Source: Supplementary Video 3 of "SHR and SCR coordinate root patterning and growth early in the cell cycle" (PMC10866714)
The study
The authors film living Arabidopsis roots for many hours and measure the transcription factor SHORTROOT (SHR) in single nuclei, to test how its level over time relates to how cells divide. Roots of shr2 mutants have one ground tissue layer instead of separate endodermis and cortex, because the formative division that separates them is missing. Proliferative divisions add cells of the same kind; the two differ by a 90° turn of the division plane.

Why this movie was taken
It shows a shr2 root carrying SHR-GFP that is switched on by dexamethasone through the SHR promoter (SHR:GAL4-GR UAS:SHR-GFP), here at 10 μM. Green, SHR-GFP; magenta, H2B-RFP, marking nuclei. Left panel, both channels; right panel, SHR-GFP alone. Frames are registered median longitudinal confocal slices of the growing root tip, 15 min apart; the clock reads h:min:s. The white box follows cell 3 of the left ground tissue file. The scale bar has no printed length.

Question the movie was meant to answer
When and where does SHR-GFP appear after induction, and what happens in the boxed cell?

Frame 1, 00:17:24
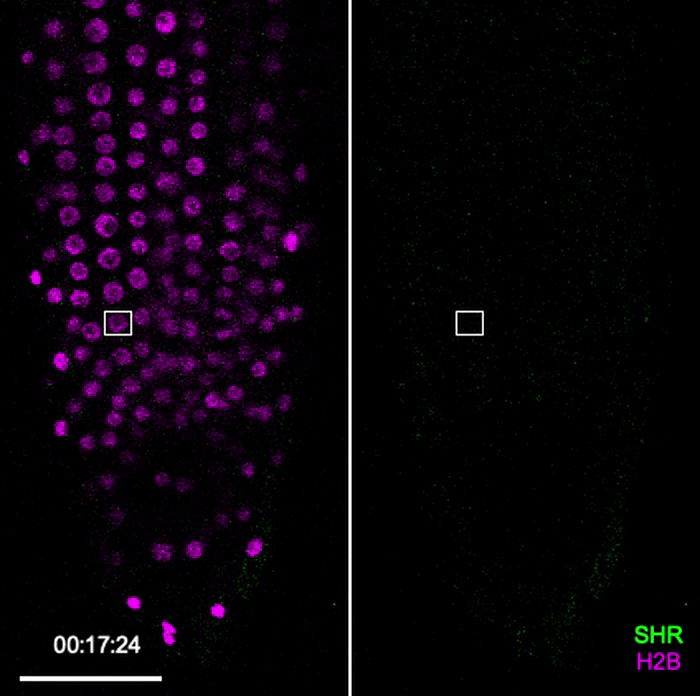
The shr2 root tip is still in its uninduced state: dividing meristem cells stacked in files, with a single ground tissue layer between the epidermis and the central stele. In wild-type roots, SHR is transcribed in the stele and the protein moves through plasmodesmata into the adjacent layer, where it works with SCARECROW to switch on targets including the cyclin CYCD6;1. Cells there then divide parallel to the root's long axis, splitting the layer into endodermis and cortex. Without SHR, ground tissue cells make only proliferative divisions, which lengthen the file.

Here the SHR promoter drives GAL4-GR, which is held inactive in the cytoplasm until dexamethasone lets it enter nuclei and activate UAS:SHR-GFP. The restored protein must therefore be transcribed, translated and moved outward before ground tissue can respond, so a delay is expected.

At 17 min, no nucleus in stele or ground tissue holds SHR-GFP above the background speckle; the faint haze along the root cap flank is not nuclear and is probably autofluorescence. H2B shows the boxed cell's single round nucleus with a darker centre, probably the nucleolus, so the cell is in interphase and has not yet committed visibly to either division plane.

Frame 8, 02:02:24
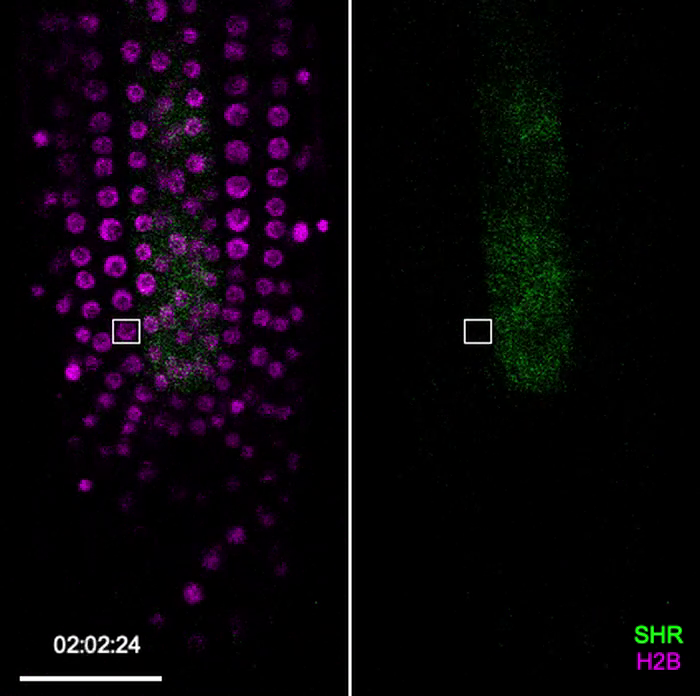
Stele cells are now making SHR-GFP, but the ground tissue has not detectably received it. The signal is barely above background at 1:17, clear at 1:32, and strengthens through 2:02. If the clock starts at dexamethasone addition, this lag would cover GAL4-GR entry into nuclei, UAS transcription, translation and GFP maturation.

SHR-GFP fills the central cylinder and stops sharply near its tip, as expected from the SHR promoter's domain. It rises in many stele cells together, most strongly in the young stele. There it is diffuse, spanning nuclei and the space between them; in wild type, stele SHR is likewise both cytoplasmic and nuclear, whereas SCARECROW helps retain it in endodermal nuclei.

The ground tissue files flanking the stele remain dark, so any protein moving outward is still below detection. The boxed cell keeps one round interphase nucleus, without visible SHR-GFP or mitosis.

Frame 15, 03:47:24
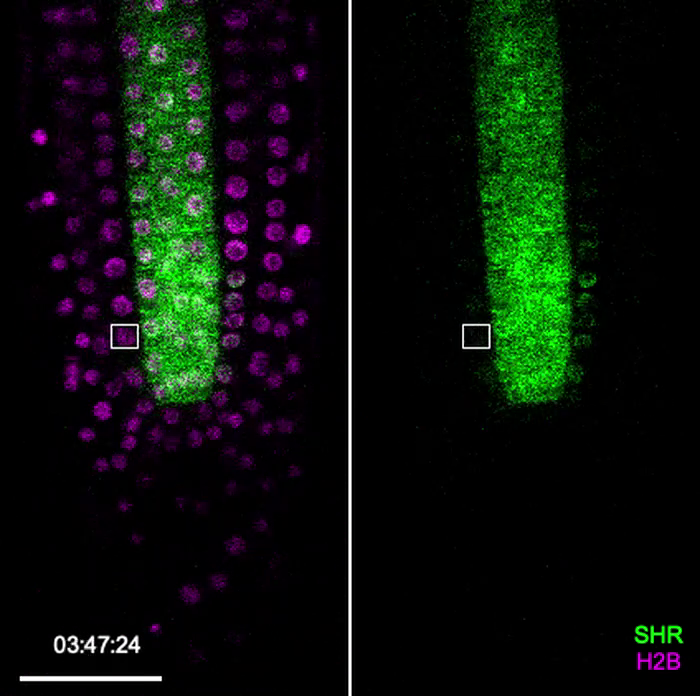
SHR-GFP has now reached ground tissue on one side of the root. The stele keeps making more throughout the interval, now along its whole visible length, and by about 3:17 faint signal appears in the right ground tissue file, strengthening to 3:47. That is nearly two hours after stele signal became clear. The delay, the much lower level and the position beside the brightest young stele fit protein moving out through plasmodesmata better than local transcription.

In these cells SHR-GFP coincides with H2B, as a ring around a darker centre that is probably the nucleolus, whereas in the stele it stays mostly diffuse, with only a few older nuclei beginning to stand out by 3:47. Nuclear retention by SCARECROW, as in wild type, probably explains this. The next layer out remains dark, as do older ground tissue cells shootward.

The left file shows only a faint haze in places. The boxed cell has no clear nuclear SHR-GFP and keeps a single interphase nucleus; the lag between sides may be real or partly focal, since H2B there is also dimmer. No formative division is visible yet.

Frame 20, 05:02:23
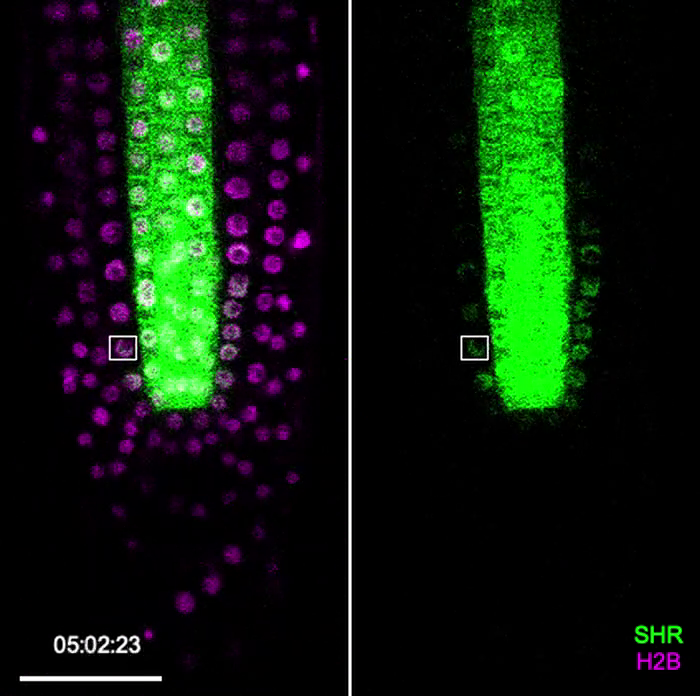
SHR-GFP has now entered the boxed cell, so both ground tissue files are receiving the protein. Its nucleus shows a faint signal from about 4:02, and by 5:02 SHR-GFP traces a broken ring with H2B around a dark centre, probably the nucleolus. Its neighbours in the left file also acquire nuclear signal, strongest in the cell nearest the stele tip and fading shootward. The boxed cell thus trails the first right-file cells by about 45 minutes, though weaker detection on that side may exaggerate the lag.

The young stele keeps accumulating SHR-GFP until its display saturates, yet the right file's nuclei do not brighten in proportion, so probably only a small share of the protein moves out. More of the older stele nuclei now stand out above their cytoplasm.

The boxed cell remains in interphase with one nucleus. SHR is therefore present before mitosis, but no ground tissue cell has yet visibly made a formative division.

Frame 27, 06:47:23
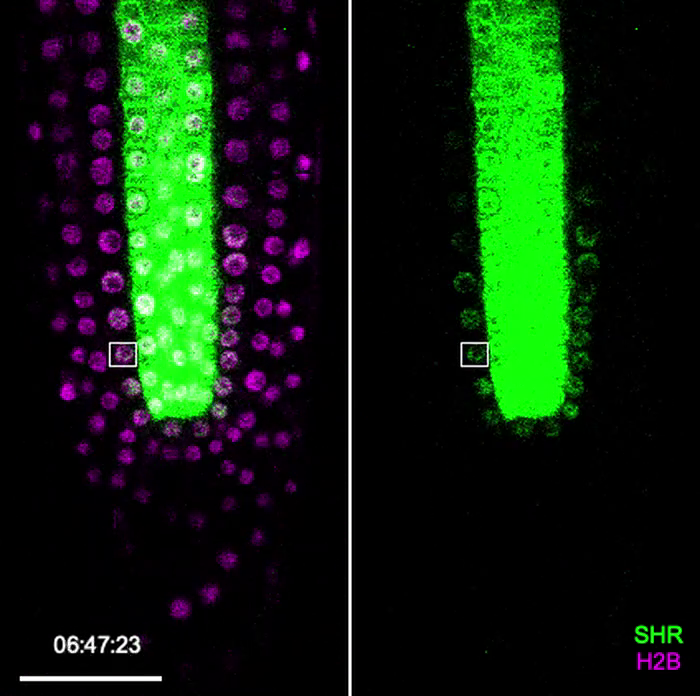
The stele is now supplying SHR-GFP to every cell bordering its young end, including those just below its tip. Nuclei there, at the quiescent center position, gain clear SHR-GFP between about 5:47 and 6:17, where earlier there was only haze. In wild type, SHR also moves into the quiescent center and adjoining initials, so the restored protein follows its normal route.

In both ground tissue files, SHR-GFP becomes a more complete nuclear ring and faintly reaches older cells shootward, while the next layer outward stays dark. That one-layer limit fits capture in nuclei, probably by SCARECROW. The left file has largely caught up with the right. The stele's saturated display hides any further rise, but ground tissue remains far dimmer.

The boxed cell keeps SHR-GFP for this whole interval, yet its single nucleus shows no condensed mitotic chromatin. Neither file gains a second row of nuclei. SHR presence therefore does not trigger immediate mitosis; the cell is probably still progressing toward it.

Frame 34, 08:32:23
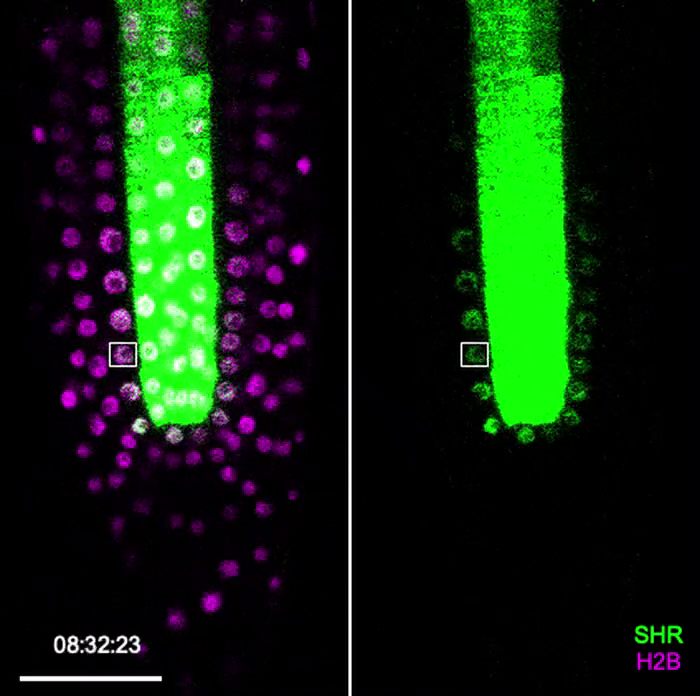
Stele cells keep supplying SHR-GFP to the adjoining layer, but the boxed cell still has not divided, about four and a half hours after its first faint nuclear signal. It keeps a modest SHR-GFP ring around the dark centre of one round nucleus, and neither file gains a second row of nuclei. Exposure alone therefore has not triggered mitosis; readiness in the cell cycle is probably also needed.

In the right file, a ground tissue cell further shootward, where SHR-GFP is barely detectable, appears to divide: its H2B condenses near 7:02 and forms two bars stacked along the root axis by 7:17. That orientation fits a proliferative division, consistent with little SHR influence there.

From 8:02, one nucleus at the left corner of the stele tip holds much more SHR-GFP, and the left file strengthens slightly while older right-file cells fade. The focal plane also shifted around 7:47, dimming H2B in older outer layers, so these opposite changes may partly be optical.

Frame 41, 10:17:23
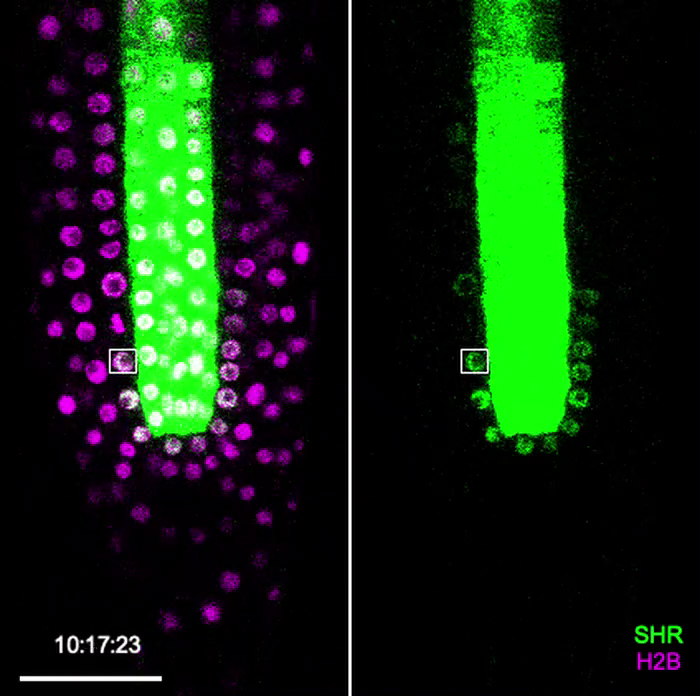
Ground tissue cells around the boxed one are now entering mitosis, with differing division planes. The left-file cell just shootward condenses its H2B by 10:17 into a compact plate lying along the root axis. Its daughters should separate radially if that plate holds, making this an apparent formative division, not yet completed. Its SHR-GFP starts falling from about 9:32 and is down to about a third by 10:02, while the nucleus is still round with unchanged H2B; it is undetectable at the plate. The boxed nucleus brightens over the same frames, so a shared focus drift or bleaching does not explain the loss. SHR is probably degraded or exported before mitosis, with the remainder dispersing when the nuclear envelope opens.

Two cells further shootward, a cell with weak SHR-GFP, also fading beforehand, condenses by 9:47, separates its chromosomes along the axis by 10:02 and has stacked daughter nuclei by 10:17. That is proliferative, so having SHR does not guarantee a turned plane; its level or timing probably matters. In the right file, two cells condense by about 9:17. Their regions later contain nuclei farther from the stele, one with a dim inner neighbour, suggesting formative divisions, though poor focus leaves this uncertain.

The boxed cell remains in interphase, its SHR-GFP ring now brighter. Stele cells also divide along the axis near 9:17.

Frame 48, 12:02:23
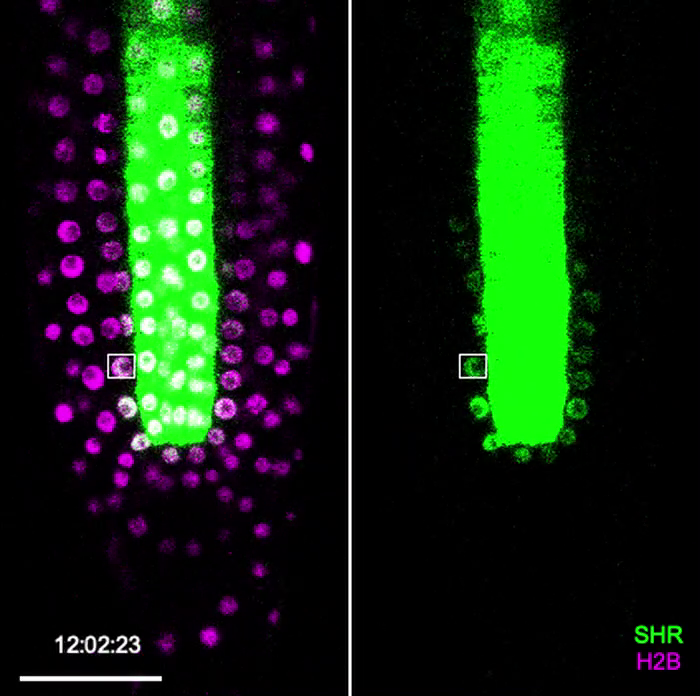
The left ground tissue file is now splitting into two layers, while the boxed cell still waits in interphase. The apparent formative division just shootward of it is confirmed: its chromosomes separate radially by 10:32, giving side-by-side daughter nuclei. The next cell shootward, which held a weakening SHR-GFP ring at 10:17, follows one frame behind, with an axially aligned plate at 10:32 and radially separating chromosomes by 10:47.

Beyond the earlier stacked pair, three more left-file cells also appear to divide formatively, near 10:47, 11:17 and 12:02: each leaves a clear outer daughter and a dim inner one against the stele. Their SHR-GFP had been faint, weaker than the peak in the cell that divided proliferatively, so signal strength alone does not set the plane; timing within the cell cycle may.

SHR-GFP returns to the daughters touching the stele in the two divisions nearest the boxed cell, faintly from about 11:32 and clearly by 12:02, while their outer sisters remain dark. The inner cell probably receives fresh protein from the stele and captures it, as wild-type endodermis does, leaving the outer cell cortex-like. The earlier stacked daughters both still border the stele, and both show faint signal.

In the right file, two dim inner nuclei beside SHR-negative outer ones strengthen the earlier suggestion of formative divisions there. The boxed cell keeps its SHR-GFP ring without visible condensation, so neighbours with similar or much weaker signal have divided first.

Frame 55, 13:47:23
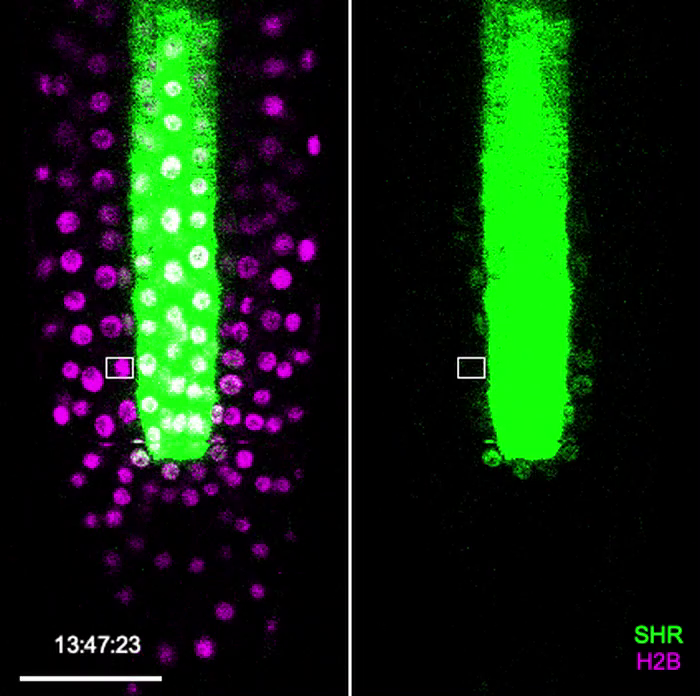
The boxed cell is finally entering mitosis, nearly ten hours after SHR-GFP first appeared in its nucleus. Its SHR-GFP ring holds through 12:47, weakens by 13:17, is down to about a quarter by 13:32 with H2B unchanged, and is gone at 13:47, when its H2B is compact and bright with no dark centre. The fading again starts before clear condensation, so SHR may be degraded or exported before the nuclear envelope opens. The division plane is not yet readable. The rootward neighbour also loses most of its SHR-GFP by 13:47 while its interphase-like H2B stays nearly as bright, so it is probably following.

Formative divisions continue in both files. In the left file, one more cell well shootward separates its chromosomes radially at 12:17. In the right file, the SHR-positive cell near the stele tip forms a steep, slightly tilted plate at 12:32 and side-by-side nuclei by 12:47. By 13:47 only the inner daughter has regained SHR-GFP, repeating the left file's pattern. Further shootward, two adjacent right-file cells with weak SHR-GFP condense in turn and separate their chromosomes radially, one at 13:32 and the next at 13:47. The SHR-negative layer outside instead shows stacked chromosome bars at 12:17, a proliferative division.

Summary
Stele cells use the induced SHR promoter system to make SHR-GFP, and the neighbouring ground tissue receives it, probably through plasmodesmata. At 0:17 no nucleus holds detectable SHR. Stele signal is barely visible at 1:17, clear by 1:32, and later saturates the display. SHR appears in right-file ground tissue nuclei around 3:17, in the boxed left-file cell around 4:02, and just below the stele tip by about 6:17. The next layer outward stays dark, consistent with nuclear capture by SCARECROW, which is known from other work [PMC4946880].

Mitosis follows hours later. One right-file cell with very faint SHR divides proliferatively around 7:17, and one left-file cell with weak SHR does so around 10:02. Most later ground tissue divisions are formative: in the left file, six cells appear to separate their chromosomes radially between 10:32 and 12:17, and in the right file three do so between 12:47 and 13:47, after two probable cases near 9:17. Near the tip, the inner daughters regain SHR while the outer ones stay dark. The single layer is thus becoming two, with the inner daughters endodermis-like in retaining SHR. The boxed cell waits until 13:47 before condensing.

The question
The movie answers the first part clearly and the second partly. SHR-GFP appears in the stele at 1:17–1:32 on the movie clock, then in adjoining ground tissue from about 3:17 to 4:02; the 3:47 and 6:47 frames show this outward order. Exact onset depends on detection and on when dexamethasone was added.

The boxed cell gains faint nuclear SHR from about 4:02, clear by 5:02, and brighter by 10:17. It loses SHR between 12:47 and 13:47, most of it before its chromatin becomes compact at 13:47, which indicates entry into mitosis. The movie ends before its chromosomes separate, so its division plane is not shown. Its neighbours' formative divisions make that outcome likely but do not prove it.

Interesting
First, SHR leaves the nucleus before mitosis. In the boxed cell it drops to about a quarter by 13:32 with H2B unchanged, and left-file neighbours lose theirs over roughly 45 minutes before condensing. They do so at different times, and the boxed cell brightened while its neighbours faded, so shared focus drift or bleaching is unlikely. SHR may be degraded or exported late in G2, so that earlier exposure sets the division plane. The early loss is fairly certain; its mechanism and role are not. Faster z-stacks with a cell cycle reporter, with and without proteasome inhibition, would test this.

Second, inner daughters recover SHR but their outer sisters do not. Contact with the stele and nuclear capture may set the two fates within about an hour of division. The pattern is fairly certain near the tip, since it recurs in both files; the mechanism is not. Blocking plasmodesmata with inducible callose, or depleting SCARECROW, would test it.

Third, SHR level does not by itself predict timing or plane. The boxed cell divides after neighbours with similar or much weaker SHR, and one SHR-positive cell divides proliferatively although left-file cells with fainter signal divide formatively. Cell cycle phase at SHR arrival may set both. This is tentative, given few cells, one focal plane and dim inner daughters shootward. Tracking SHR arrival against an S-phase reporter such as PCNA in many cells would test it.

